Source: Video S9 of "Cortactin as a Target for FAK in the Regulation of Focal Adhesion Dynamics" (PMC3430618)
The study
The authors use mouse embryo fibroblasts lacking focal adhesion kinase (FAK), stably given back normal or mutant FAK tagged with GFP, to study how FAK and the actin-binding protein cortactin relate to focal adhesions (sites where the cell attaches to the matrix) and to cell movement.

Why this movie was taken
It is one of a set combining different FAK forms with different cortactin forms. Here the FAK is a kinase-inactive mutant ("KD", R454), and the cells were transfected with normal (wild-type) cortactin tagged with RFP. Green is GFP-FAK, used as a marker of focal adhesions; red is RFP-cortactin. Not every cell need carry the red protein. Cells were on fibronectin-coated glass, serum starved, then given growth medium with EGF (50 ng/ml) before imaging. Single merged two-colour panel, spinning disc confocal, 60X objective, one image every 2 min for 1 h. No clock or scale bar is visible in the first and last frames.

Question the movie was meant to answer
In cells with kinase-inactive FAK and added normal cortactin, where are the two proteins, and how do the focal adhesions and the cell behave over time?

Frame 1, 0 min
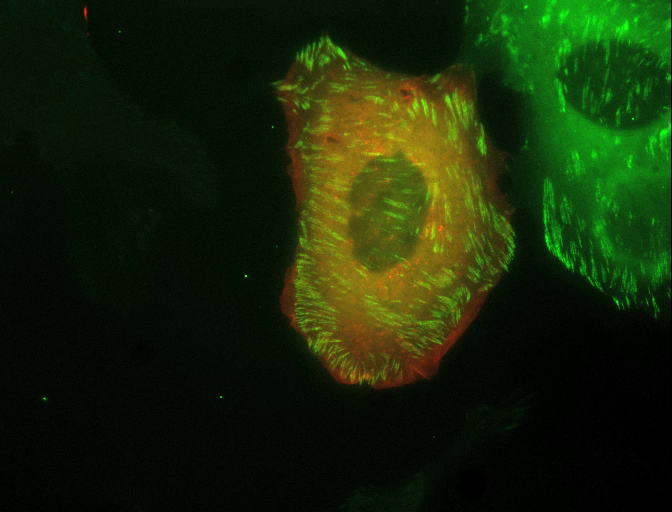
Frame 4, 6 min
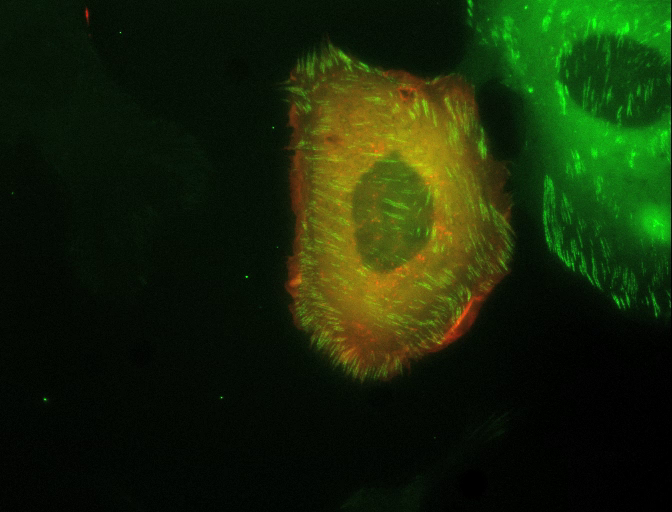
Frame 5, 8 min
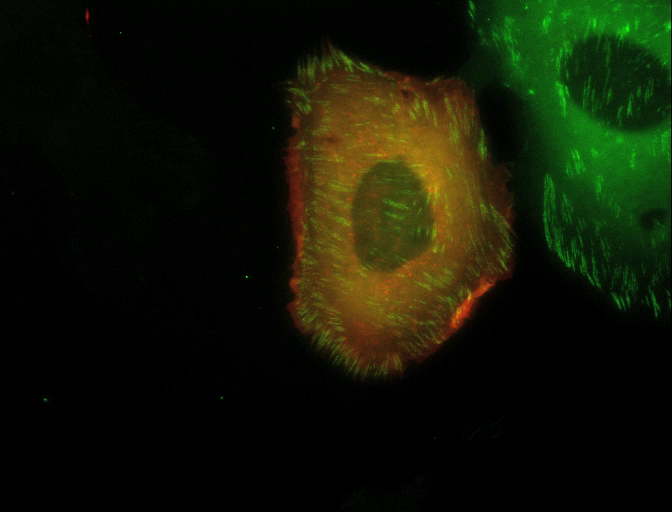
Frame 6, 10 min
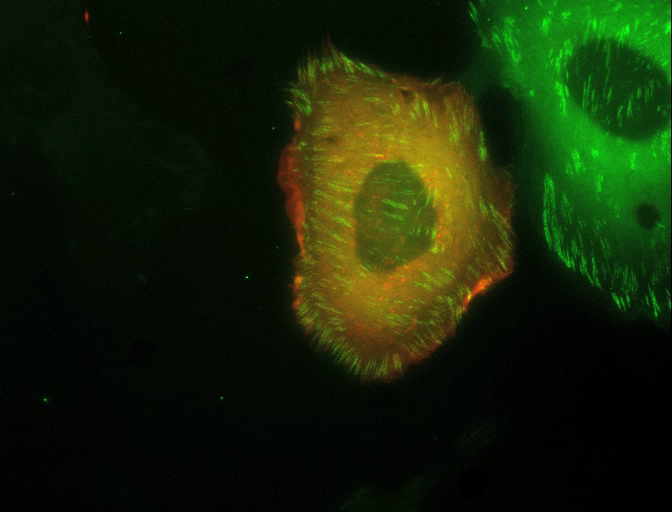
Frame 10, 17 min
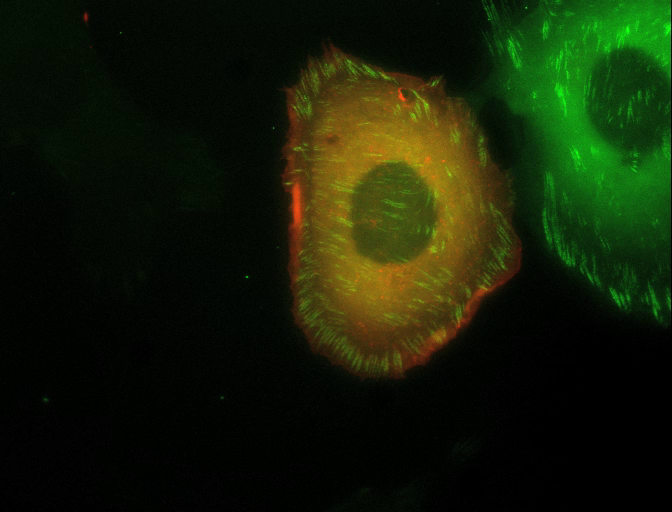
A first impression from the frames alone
A diffuse GFP-FAK ring closes to a spot, then a round hollow opens there and travels to the nucleus: probably a circular dorsal ruffle making a macropinosome. Seen: at 0-2 min the neighbour has a broad, hazy arc or ring. It tightens at 4 min, becomes a bright blob at 6 min, and is replaced at the same place by a dark hollow at 8 min that is round by 10 min. The hollow moves to the lower nuclear edge by 12-14 min. The notes describe a patch followed by a hollow but not the preceding ring. Known: growth factors such as EGF can induce circular dorsal ruffles that contract and close into macropinosomes, which then move inward. Inference: the ring, spot and hollow are one event. If so, dorsal ruffle closure can proceed in a cell re-expressing kinase-inactive FAK without added tagged cortactin. The ring's GFP signal may be only thicker cytoplasm, not FAK recruitment.

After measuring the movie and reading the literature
A closing surface ring becomes an internal bubble
In one mouse cell from a line carrying a kinase-dead adhesion protein, a hazy ring shrank to a bright spot within 6 minutes and a dark bubble then appeared there and moved to the nucleus, which matches the way growth-factor-treated fibroblasts are already known to swallow fluid, although no actin, membrane or fluid marker was used to prove it.

The decisive tests cannot be run here: there is no actin, membrane or fluid marker, no z-stack and no soluble fluorophore. What follows is one event in one cell, identified by its shape and order.

The first reader's description is right. In the neighbouring cell a diffuse GFP-FAK band lies below the nucleus. Its radius falls from about 49 to 39 to 21 pixels in four minutes, and at six minutes it is a single bright spot. Only the side facing the cell margin can be fitted; the frame edge cuts off the rest. Two minutes later a dark hollow occupies the place, rounds up to about 20-23 pixels, moves 41 pixels in one interval and reaches the nucleus. A smaller dark body stays there to the end.

Adhesions stay in register to under a pixel, which argues against stage or focus artefact. Their sharpness does decline slowly everywhere, and the first hollow frame has a global intensity dip, but the hollow outlasts it.

The best explanation, about 0.85, is a circular dorsal ruffle closing into a macropinosome. Published fibroblast ruffles contract and collapse into macropinosomes, which then travel to the nucleus. Growth factors including EGF are known inducers, but EGF as the cause is untested: growth medium was added with it. The green ring is most simply thicker cytoplasm, since YFP alone also looks concentrated around new macropinosomes.

It does not repeat: 0 of 5 other movies show a full sequence, including the one other kinase-dead movie opened. Small vacuoles without a ring appear in a normal-FAK cell. These few cells cannot give a frequency.

Whether the ring clears adhesions beneath it is unresolved. From frame 1, survival is 8 of 12 swept and 11 of 17 unswept; from frame 4, it is 3 of 6 and 13 of 17. I do not claim it.

The first reader's phrase about closure without added tagged cortactin should be narrowed. R454 cells contain endogenous cortactin (Fig 6), and the red signal here just follows green.

The paper's text does not mention ruffles or macropinocytosis, and Figures 2, 6, 8 and 9 do not show the event. I found no paper testing ruffle closure in FAK R454 or FAK-null fibroblasts. What is new is only that genotype, with one example: an ordinary process in a cell not previously examined for it.

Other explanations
1) Focus or stage artefact: about 0.03; adhesions stay in register, the other cell shows no matching change, and a focus shift does not shrink a ring concentrically. 2) Debris or another cell above: about 0.04; would not leave a travelling hollow in the cytoplasm. 3) Ring and hollow unrelated: about 0.05; small vacuoles without a ring do occur (S1; a small dark spot near (658,165) in frames 1-4 here), but this hollow is much larger and appears at the closing point. 4) Ventral actin wave or rosette: about 0.03; the ring is diffuse, not adhesion-like. 5) FAK R454 recruitment in addition to volume: about 0.2, not separable here.

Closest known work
Nearest, opened: PMC5481797, CDRs expand, reverse, contract and collapse into macropinosomes; same order of events, but with actin and phase imaging and no FAK mutant. PMC4689489 (opened): ruffle to cup to macropinosome to nucleus in starved MEFs given PDGF; YFP alone appears concentrated round new macropinosomes; differs in growth factor and genotype. PMC4289068 (opened): quantified CDR closing to points in fibroblasts; no FAK mutant. PMC11507850 (opened): review, EGF and CDR-mediated EGF receptor uptake, cortactin on the CDR ring. PMC2934852 (opened): phosphorylated FAK in ruffles of astrocytoma cells after pervanadate; not CDR closure. PMC8236918 (opened): passages on FAK only; macropinosomes and integrin uptake. Left as new: only the genotype, one example in a FAK R454 line; no such test found.

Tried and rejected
Adhesion loss under the ring, mixed and not claimed. For: area fraction in the swept zone 0.116 (frame 4) to 0.016 (frame 9) while the left unswept interior went 0.143 to 0.126; but unswept cytoplasm above the ring also fell, 0.210 to 0.101, and the filter passes part of the ring and spot. Individual adhesions, interior only, present at frame 12: from frame 1, 8/12 swept versus 11/17 unswept (threshold 7) and 4/9 versus 9/17 (threshold 10); from frame 4, 3/6 versus 13/17 and 1/4 versus 12/17. The frame-4 start leans toward loss, the frame-1 start does not; too few objects. Also failed: automated tracking of the hollow after about frame 11, circle fits in frames 5-6 (no ring), red channel as cortactin readout, first version of the hollow detector (no output).

